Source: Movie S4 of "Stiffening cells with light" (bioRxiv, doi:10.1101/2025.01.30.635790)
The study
The authors ask whether exciting fluorescent probes, as in ordinary fluorescence microscopy, affects the mechanical properties of living cells. They measure cells by profile microindentation, in which a held cell is pressed against a flexible probe and viewed from the side.

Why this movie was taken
It applies the method to a second cell type, a PLB-985 cell (human myeloid leukaemia line, differentiated to be neutrophil-like), loaded with DCFH-DA, a probe that becomes fluorescent when oxidised by reactive oxygen species. Single transmitted-light view, so no fluorescence is shown. Left: a stiff micropipette holding the cell. Right: the microindenter, a flexible micropipette ending in a glass bead. A piezo stage moves the cell against the bead until a set force (0.4 nN), then withdraws it. Protocol: two indentations, 10 s of blue light, two more indentations; no image is shown during the light. 100x objective, room temperature, playback accelerated 4x, no clock. Scale bar 5 µm.

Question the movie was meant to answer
Does the cell respond to being pressed in the same way before and after the light exposure, and does its appearance differ?

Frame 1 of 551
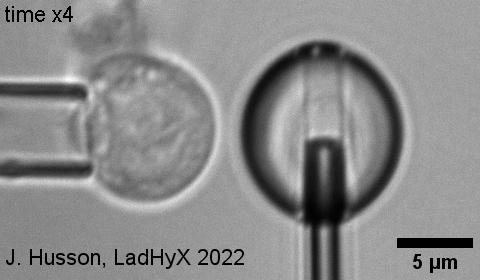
A neutrophil-like PLB-985 cell resists deformation mainly through its cortex, a thin, myosin-tensed actin network under the plasma membrane, backed by a viscous cytoplasm and the nucleus. In neutrophils generally, the membrane is stored in folds and ruffles, so the surface can change shape without stretching the bilayer, and cortical tension rounds a resting cell. Here the cell seems to be in that resting state: its free side is a smooth arc, about 9-10 µm across, with no blebs or leading lamella. Gentle suction draws only a shallow cap, about 1 µm deep, into the holding pipette, so the cortex is bearing the pressure without the cell flowing in. Fine texture and a few refractile grains, probably granules or vesicles, fill the interior, but the nuclear lobes cannot be made out. Blurred material behind the cell could be debris or a protrusion out of focus.

A clear gap separates the cell from the bead, so it is not yet loaded. The first two presses to 0.4 nN will give its mechanical baseline. Blue light will then excite oxidised DCFH-DA, which can itself generate reactive oxygen species; these could alter actin, myosin or membrane, and the later presses will test for that.

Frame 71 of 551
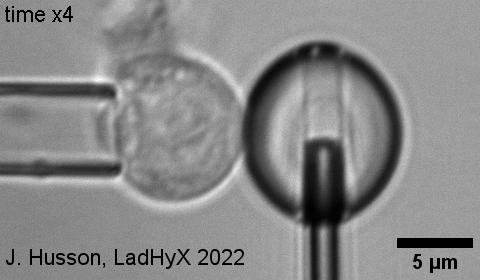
The cell has just begun its first baseline press. The stage carries it toward the bead at a steady rate over about 2 µm, and its rounded front keeps its shape until it touches the bead near the end of the approach. The cell does not reach out to close the gap. By now its leading pole is slightly flattened over a small patch, with an indentation of at most a few tenths of a micrometre.

At this shallow depth the load probably falls on the local cortex and the folded membrane over it, with the nucleus little involved. The effect stays local: the cell does not visibly bulge sideways, its grains keep their arrangement, and the cap in the holding pipette stays about 1 µm deep, so little cytoplasm has been displaced. The bead has barely moved, so the force is probably still low.

The blurred material travels with the cell, so it is attached to the cell or pipette, not free debris; a protrusion remains possible.

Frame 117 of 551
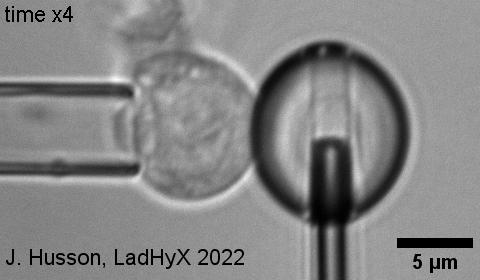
The cell is now fully engaged in its first baseline press, yielding at the front while pushing back on the bead. The stage advances the cell steadily by about 1.2 µm; the bead is driven back about 0.5 µm, so roughly 0.6 µm goes into deforming the cell. Its front is now moulded to the bead over a patch several micrometres wide.

The bead hardly moves at first, then takes a growing share of the advance. Resistance therefore rises with depth, as expected when a widening contact recruits more tensed cortex and cytoplasm, with no need for active stiffening. Unfolding membrane reserves could supply the extra surface, though folds are not resolved here.

The cell shows no clear sideways bulge or bleb, its grains keep their arrangement, and the held cap stays about 1 µm deep. Displaced cytoplasm is probably spread thinly through the cell. Loading is still under way, so recovery cannot yet be judged.

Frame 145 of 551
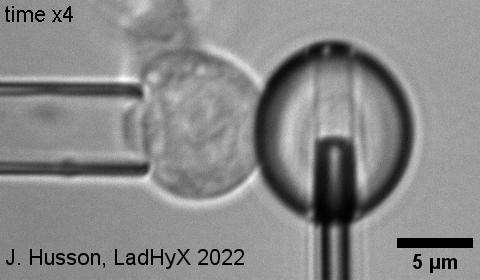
The cell has been loaded to the end of its first press, sinking deeper while passing more of the force on to the bead, and the stage is just turning back. Until the frame before last, it advances by about 0.65 µm; the bead gives way by roughly 0.35 µm and the cell shortens by a similar amount between holding pipette and bead. Bead and cell move steadily, with no slip or sudden give, so the cortex shows no sign of tearing or detaching from the membrane. The bead takes nearly half the late advance, which fits a passive, tensed shell over viscous cytoplasm; any further rise in stiffness is too small to resolve.

The front stays moulded to the bead. The held cap remains about 1 µm deep and the flanks show no clear bulge or bleb, so the displaced volume is still spread thinly. Fine internal texture shifts, probably as cytoplasm rearranges under load. In the last frame both holding pipette and bead step back by about 0.1 µm, so the set force was probably reached at a total bead retreat of about 0.8 µm. Recovery is still to be seen.

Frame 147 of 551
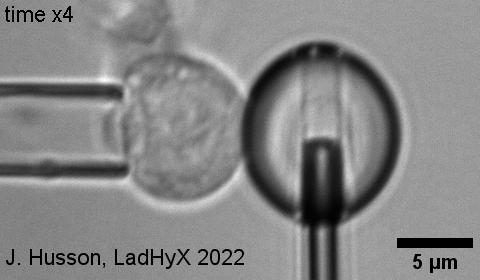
The first press has ended, and the cell is now rebounding as the stage quickly withdraws it. Over these two frames the holding pipette pulls back about 1.3 µm, more than twenty times faster per frame than the loading. The bead follows by about 0.8 µm, and the cell lengthens by the remaining 0.4-0.5 µm.

The bead is back at its unloaded position, and perhaps 0.1 µm past it, so the compressive force is gone; yet the cell has recovered only part of its indentation and its front still rests on the bead. The bead follows closely at first, then the cell takes a larger share. That fits a tensed cortex springing back while viscous cytoplasm and membrane flow lag. The slight overshoot leaves room for weak adhesion or for fluid drawn along by the fast withdrawal, but no tether or drawn-out front is visible.

The held cap stays about 1 µm deep and no bleb appears, suggesting that cortex and membrane remained attached.

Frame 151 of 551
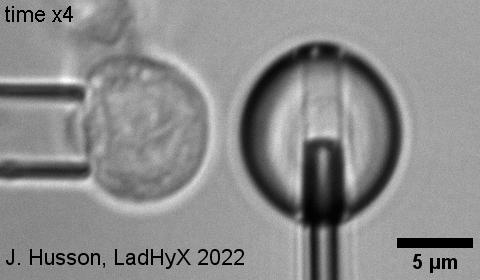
The cell has let go of the bead and kept a slightly blunted front, so it recovers its shape more slowly than it is withdrawn. It still touches the bead, or nearly so, one frame after the last view; by the next, a gap of almost 1 µm has opened. The cell lengthens by only about 0.2-0.3 µm around separation, then holds that length while the stage carries it away. A flattened patch about 2-3 µm wide remains where the bead pressed, though shallower than the original dent.

The separation is clean: the bead is not dragged toward the cell, nor does it snap back, and no tether appears. This weakens the adhesion explanation in my last note. The lag more probably reflects viscous cytoplasm and cortex that remodelled under load, with cortical tension set to round the front over a longer time. Intact flanks, an unchanged held cap and undisturbed grains argue against gross damage.

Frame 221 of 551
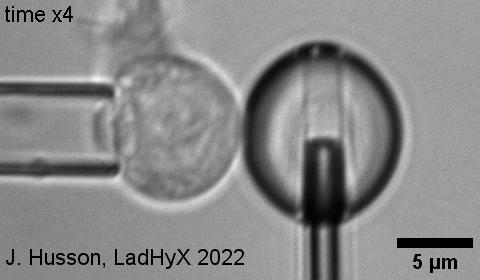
The cell has become rounder after the first press and is now meeting the bead for its second, but it has not regained its full length. A few frames after release the holding pipette jumps about 2 µm toward the bead between one frame and the next, so part of the recovery falls in an unrecorded gap of unknown duration. Across that gap the blunted front fills out by about 0.1 µm. The cell then gains almost nothing while free, and stays about 0.15-0.2 µm shorter from holding pipette to front than before the first press.

Most of the recoil therefore came around release, when cortical tension sprang back; the remainder is slow or lasting, as expected if viscous cytoplasm or a remodelled cortex holds part of the deformation. A small rotation in the pipette could also shorten the visible length.

The stage carries the cell forward steadily by about 1.8 µm, and its front reaches the bead near the end. The bead has barely moved, so force is still low and any new dent is too shallow to measure. The held cap remains about 1 µm deep and no bleb appears. Oblique streaks persist inside, whether nuclear folds or cytoplasmic structures. The material behind the cell keeps changing shape and begins to show a fine point, which favours a living protrusion over inert debris.

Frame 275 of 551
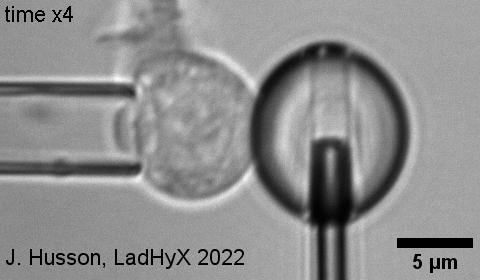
The cell is well into its second baseline press, and it is resisting in much the same way as in the first. The stage advances it steadily by about 1.4 µm and the bead retreats by about 0.5 µm, so roughly 0.9 µm goes into closing any remaining gap and shortening the cell. The bead scarcely moves at first, then takes a larger share as the front moulds to it over about 4-5 µm. That again fits a widening contact over tensed cortex and viscous cytoplasm. The cell-side value exceeds the first press's 0.6 µm, but that count began with a small dent already made, so it does not show softening. The bead gave way by about 0.8 µm in the first press, so the force is probably just over half the set value.

The held cap and flanks are essentially unchanged, with no bleb. Behind the cell, a thin spike sharpens and extends out of the once blurred material, while the cell and holding pipette stay in focus. That looks like an active protrusion or ruffle being reshaped, though attached debris swinging into focus is not excluded.

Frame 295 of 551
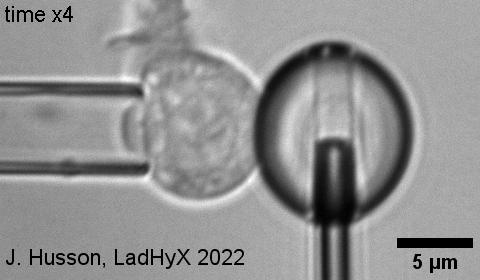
The cell is near the end of its second baseline press, and its resistance closely repeats the first. The stage advances it by about 0.5 µm; the bead retreats by about 0.25-0.3 µm and the cell shortens by roughly the same amount, matching the near-equal split late in the first press. The bead's total retreat is now about 0.7 µm, a little short of the 0.8 µm at the end of the first press, so the force is probably near 0.4 nN, though withdrawal has not begun.

Since contact, the cell has taken up about 1.0-1.1 µm, much as in the first press. Any difference is within the uncertainty over the contact point. One press therefore seems to leave no marked softening or stiffening, even though the cell began slightly shorter. This makes a usable baseline before blue light.

The front remains moulded to the bead, without sudden give, bleb or clear flank bulge, and the held cap barely changes. The spiky material moves with the cell and is still changing shape, so it is attached and probably alive, but its nature remains unclear.

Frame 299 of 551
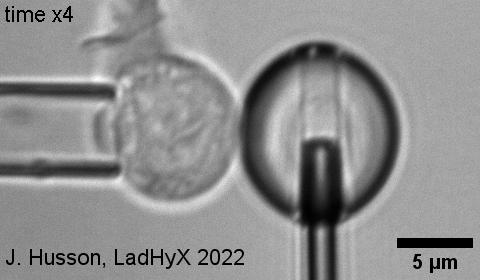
The cell has finished its second baseline press and is springing back as the stage withdraws it, much as it did after the first. The front stays deeply moulded for about one more frame, then the holding pipette pulls back about 1.8 µm over three frames. The bead follows by about 0.9 µm, returning close to its unloaded position, and the cell lengthens by roughly 0.8 µm.

The bead follows almost fully at first, then less and less as the cell takes up more of the withdrawal. As force falls, the contact patch narrows until the cell barely touches the bead. That again fits fast recoil of the tensed cortex; the cell has not regained all of its 1.2 µm shortening, so viscous cytoplasm and remodelled cortex probably still lag.

The front is not drawn out, no tether or bleb appears, and the held cap is unchanged. Repeated loading has left no visible cortical damage, but clean separation and full rounding are still to be seen.

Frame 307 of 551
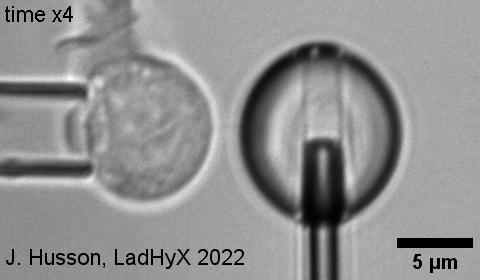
The cell has separated cleanly from the bead after its second press and is round again. The front lets go within about a frame of the last view, with no tether or bleb, so adhesion is again weak. The bead sits about 0.2 µm toward the retreating cell without touching it, probably drawn by the fluid. While the stage carries the cell back, it gains at most 0.1-0.2 µm in length, and its front keeps a slightly flattened, faintly angular patch, the same viscous lag seen after the first press.

Between frames 305 and 306 the holding pipette jumps about 1.9 µm toward the bead, and the front becomes a smoother arc with no measurable change in cell length. A near-identical jump followed the first press, so it marks the start of a new cycle with a gap in the recording. By the order of the protocol, this gap, after two presses, should hold the blue light; the jump itself does not prove it.

If so, light has caused no immediate visible injury: the held cap, flanks and grains are unchanged, and the oblique streaks persist, slightly fainter, perhaps from focus. Any oxidative effect on cortex or cytoplasm must show in what the cell does next.

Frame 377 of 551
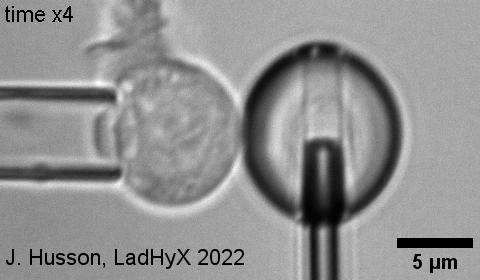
The cell is just meeting the bead for its first press after the presumed light exposure, and its outline is as before, but its own movements have nearly stopped. Through both baseline presses the spiky material behind it kept changing shape and its internal grains slowly rearranged; now the spike holds its form and the grains keep their places throughout this approach. An arrest of protrusion and cytoplasmic movement fits an effect of light, since it begins at the gap where the protocol places the exposure. Loss of actin turnover or myosin activity, or a more cross-linked cytoplasm, could cause it, but none is visible here.

The stage carries the cell forward by about 1.9 µm, with a sideways shift of about 0.3 µm on the way that recentres it against the bead. The front stays a smooth arc until it reaches the bead, which has not measurably moved, so force is near zero and stiffness cannot yet be compared.

No blebbing, swelling, spreading or clear change in the held cap appears, so cortical tension and membrane attachment seem broadly intact. The oblique streaks blur slightly near contact, perhaps from focus.

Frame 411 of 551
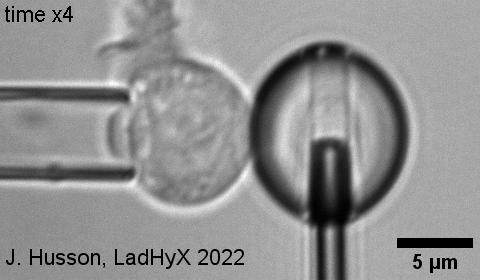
The cell is now carrying load in its first press after the presumed light exposure, and it already seems stiffer than at baseline. The stage advances it about 0.9 µm, at the earlier speed; the bead retreats by roughly 0.5 µm, so about 0.4 µm goes into closing the last of the gap and deforming the cell. Counted from the same bead movement, which avoids guessing the contact point, the difference is clear: while the bead goes from 0.1 to 0.4 µm, the cell gives only about 0.15 µm, against 0.4-0.45 µm in both baseline presses.

The bead barely moves at first, then takes about two-thirds or more of the advance as the front flattens against it; at the same force before, it took less than half. A widening contact over tensed cortex still explains the initial rise, but not this difference. Softening is excluded at this depth. Tighter actin cross-linking, higher cortical tension or a stiffened cytoplasm could each do this, and none can be seen here.

The held cap stays about 1 µm deep, no bleb appears, and the oblique streaks are clear again. The spike behind the cell remains fixed in form, so the arrest continues under load. The set force has probably not been reached.

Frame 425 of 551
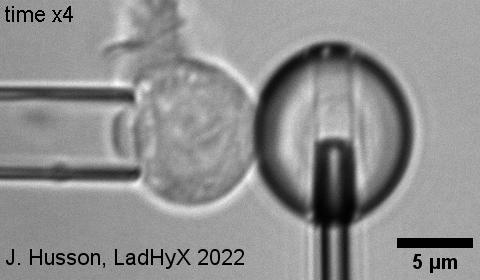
The cell is passing most of the stage's advance to the bead, so the stiffening after the presumed light exposure is now plain. The holding pipette moves forward about 0.35 µm and the bead retreats by about 0.27 µm, leaving less than 0.1 µm of further cell shortening; late in both earlier presses the split was near equal. The bead's total retreat is about 0.7 µm, close to the set force, after only about 1.0-1.2 µm of advance since contact, compared with about 1.8-2.0 µm before. The cell has therefore taken up about 0.3-0.4 µm, roughly a third of its earlier 1.0-1.1 µm.

The contact point remains uncertain by 0.1-0.2 µm, too little to account for this. Oxidants may have raised actin cross-linking or cortical tension: in cultured cancer cells, oxidative stress over longer times stiffens the cortex through actin (PMC12342840). Neither is visible here. Repeated loading is a less likely cause, since the second press matched the first.

No bleb appears, and the held cap, spike and oblique streaks persist, so the mechanical change comes without visible injury.

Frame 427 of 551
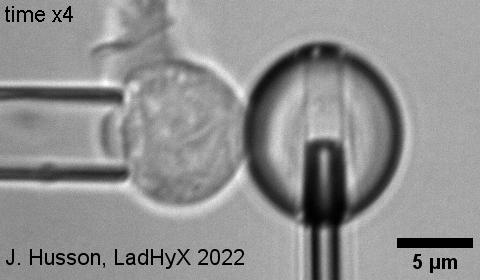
The cell has completed its first press after the presumed light exposure and is starting to unload. The holding pipette draws back about 0.7 µm, mostly in the last frame. The bead follows by about 0.65 µm, so most of its 0.7 µm deflection, and with it most of the force, has gone. The cell has lengthened by only about 0.1 µm, and its front still rests on the bead.

Withdrawal shows that the set force was reached near frame 425, with the cell taking up only about 0.3-0.4 µm against 1.0-1.1 µm at baseline. This supports stiffening beyond the uncertainty of the contact point. The small rebound fits a stiffer cell, but it is not decisive: at baseline too, the bead followed closely at first and the cell recoiled mostly as force vanished.

Tighter actin cross-linking or greater cortical tension could explain this, but remains a guess. The held cap, flanks and grains are unchanged, without a bleb or tether.

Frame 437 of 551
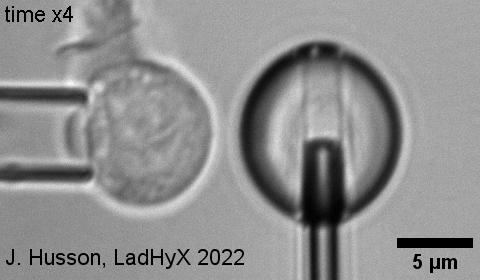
The cell has let go of the bead after its third press and soon looks nearly round, so the stored deformation was small. Its front separates within about two frames of the last view, and the bead recoils the last 0.1 µm or so to its rest position. While the stage withdraws fast, the bead drifts up to about 0.2 µm toward the cell across an open gap, so fluid drag, not adhesion, probably moves it. The cell lengthens by only about 0.1-0.2 µm, mostly around release. Any blunted patch is slight, as expected if a shallower press displaced less cytoplasm and remodelled less cortex; this fits the stiffening but does not prove it. No clear tether or bleb appears, and the held cap, grains and oblique streaks persist, so cortex and membrane probably remain attached.

Between frames 435 and 436, the holding pipette jumps about 2.6 µm toward the bead, carrying the unchanged cell with it: the same gap between cycles that followed the earlier presses. The protocol has no light here, and this time neither the cell's interior nor the spike behind it differs across the press, in keeping with the arrest of its own movements.

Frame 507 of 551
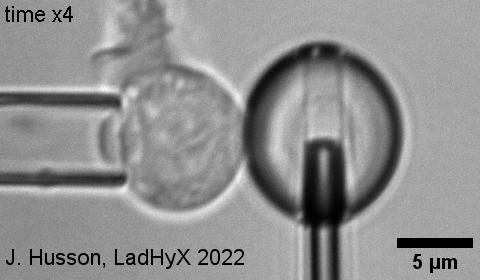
The cell is just starting its fourth press, the second after light, and its front has been a smooth arc throughout the approach. Little of the third press's deformation therefore remains, and cortical tension still rounds the cell. The stage carries it forward by about 2.2 µm, with one small step around frames 461-464 that moves it about 0.35 µm sideways and slightly forward. Its front comes up against the bead between about frames 490 and 505. The bead has retreated by less than 0.1 µm, so force is low. The front has begun to flatten over a small patch.

This load is too shallow to test the stiffening: uncertainty in the contact point is about as large as the dent. If the cell again takes up only about 0.3-0.4 µm by the set force, a lasting change after light becomes more convincing; a return to 1.0-1.1 µm would suggest a brief effect.

The held cap, grains and oblique streaks are unchanged, with no bleb or spreading. The spike behind the cell has also kept its form, so the cell stays quiet as well as intact.

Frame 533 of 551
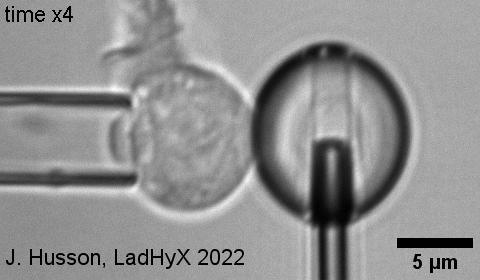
The cell is well into its fourth press and again passes most of the advance to the bead, so the resistance seen in the third press is repeating. The stage moves it steadily forward by about 0.7 µm; the bead retreats by about 0.55 µm, leaving only 0.15-0.2 µm of further cell shortening. Since contact the cell has given about 0.2-0.35 µm for nearly 0.6 µm of bead movement, roughly three-quarters of the set force. In the second baseline press it had already given about 0.9 µm at a slightly lower force.

A one-off error in the contact point is now unlikely, and a lasting stiffening after light more so the better reading. The contact patch has widened to 3-4 µm, so geometry still contributes to the rising resistance. Oxidant-driven actin cross-linking or higher cortical tension remains a guess.

The held cap and flanks are unchanged, without a bleb; the oblique streaks look fainter, perhaps from focus. Loading continues, so the final depth is not yet known.

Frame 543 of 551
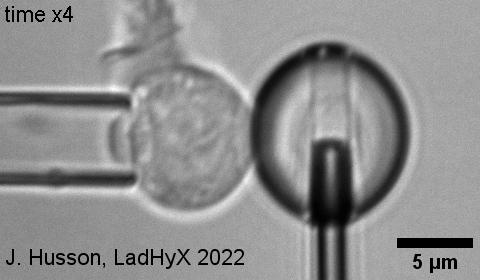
The cell has reached the end of its fourth press and is just starting to unload, having yielded little more under the last of the force. The holding pipette and bead creep forward together by about 0.2 µm, so any further shortening of the cell is below what can be resolved. Both then step back by roughly 0.3 µm in the last frame. The bead's peak retreat was therefore just under 0.8 µm, close to that in earlier presses.

At that force the cell had given only about 0.2-0.4 µm since contact, as in the third press, against 1.0-1.1 µm at baseline. Two agreeing presses make stiffening after light convincing for this cell, though without a no-light control it cannot be separated from time or repeated handling. Raised cortical tension or actin cross-linking remains a guess.

The front is still moulded to the bead, with the held cap and flanks unchanged and no bleb, so resistance rose without visible injury. Rebound and release are still to be seen.

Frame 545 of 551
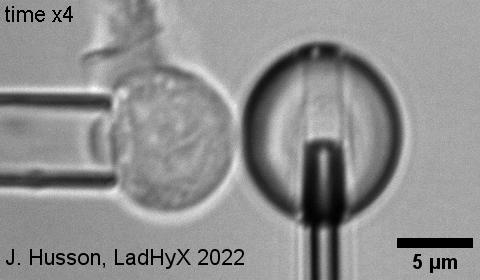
The cell has unloaded and let go of the bead after its fourth press, rebounding only slightly because the press deformed it so little. Of the first 0.6 µm or so that the stage withdraws, the bead follows about 0.5 µm, bringing it nearly to its rest position, while the front stays in contact. In the next frame the holding pipette pulls back about another 0.7 µm; the bead barely moves, and a narrow gap opens. The cell lengthens by only about 0.2 µm, against roughly 0.8 µm during unloading of the second baseline press.

The small recoil fits the shallow, stiffer response after light, but adds no independent proof, since less deformation leaves less to recover. The front remains faintly blunted, probably because cytoplasm and remodelled cortex lag, as before. The bead is not dragged and no tether appears, so adhesion to it is still weak. The held cap, flanks and grains are unchanged, without a bleb, so any oxidant effect on the cortex remains mechanical rather than visibly damaging.

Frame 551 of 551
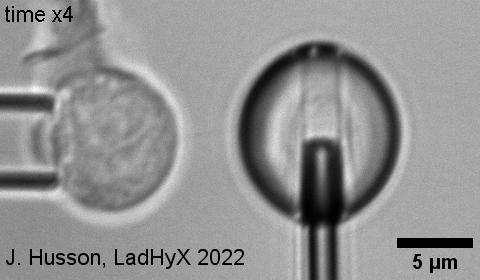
The cell is now free after its final press, and it looks much as it did before loading. The stage carries it about 3.8 µm farther from the bead, with no measurable change in its length between holding pipette and front. The faint blunting fades into a smooth arc within a few frames, as expected when cortical tension has only a shallow dent to round out. No tether appears; the bead shifts by only about 0.1 µm toward the retreating cell, probably drawn by fluid, as in earlier withdrawals.

The held cap, flanks, refractile grains and oblique streaks persist, without blebbing, swelling or spreading. Overall, the cell's outline hardly differs between baseline and after light, yet it yields only about a third as far at a similar force, and its grains and the spike behind it have stayed fixed where they used to shift. Its mechanics and its movements therefore change before any visible injury. Oxidant-driven actin cross-linking is a plausible cause; higher myosin tension is less easily assumed, since in adherent fibroblasts fluorescence illumination relaxes contractile force (PMC4686977). The oxidants, cytoskeleton and a no-light control are not shown here.

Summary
The neutrophil-like cell behaves as a tensed actin cortex over viscous cytoplasm, with suction holding only a shallow cap. Times are frame numbers, as there is no clock. In the first press (contact near 68-71, peak 144) and second (about 221-296), the front moulds to the bead, resistance rises as contact widens, and the cell yields about 1.0-1.1 µm by the end. On withdrawal it recoils quickly, keeps a blunted front (151), and stays about 0.15-0.2 µm shorter than before the first press. Meanwhile its grains rearrange slowly and a spike forms behind it.

The recording jumps after each of the first three presses (154-155, 305-306, 435-436), so a jump alone does not mark the light; the press order places it at 305-306. From there the cell's grains and the spike nearly stop moving. In the third press (contact about 377-385, peak 425) and fourth (about 490-505, peak 542), the cell yields only about 0.2-0.4 µm at similar bead deflection. It releases cleanly each time and ends round, without blebs or tethers (551).

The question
Largely answered for this cell. It does not respond in the same way: it yields about a third as far after light, and late in each press the bead takes about 80% of the advance instead of just under half. Counted from equal bead movement (0.1 to 0.6 µm), the cell gives 0.6-0.7 µm before and 0.1-0.2 µm after, so the contact point does not explain it. Both presses within each pair broadly agree. The outline hardly differs (1, 307, 437, 551), but the cell looks stilled.

One cell without a no-light or no-probe control cannot show that light, the probe or oxidants caused this. In the paper's T-cell movie with the same probe, the unlit cell keeps passing about 45% to the bead over four presses, while the lit cell rises from about 45% to 70-75%. That argues against repeated pressing as the cause. No fluorescence or cytoskeleton is visible here.

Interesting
The arrest begins within the resolution of the gap at 305-306. The spike changes shape clearly from 205 to 295, then keeps its form to 551; the interior shows the same contrast, while the holding pipette stays equally sharp. It suggests that protrusion and cytoplasmic movement stop together with stiffening. Oxidants stiffen the cortex through actin in other cells (PMC12342840), but fluorescence illumination relaxes contractile force in fibroblasts (PMC4686977), so cross-linking seems a better guess than myosin tension. Labelled F-actin, myosin and actin inhibitors, and an unlit or probe-free cell would decide.

Shape recovery has a fast and a slow or lasting part. The cell stays blunted and slightly shorter after baseline presses but rounds within a few frames after the last. This could mean a more elastic cell, or simply a shallower dent. Pressing to equal depth before and after light would separate these.

The held cap looks sharper and perhaps 0.1-0.2 µm deeper in 307 than in frame 1, then changes little. It could be slow creep under suction, which would also shorten the free cell, or a slight rotation or focus change. Confidence is low; constant-pressure aspiration with a membrane label would test it.

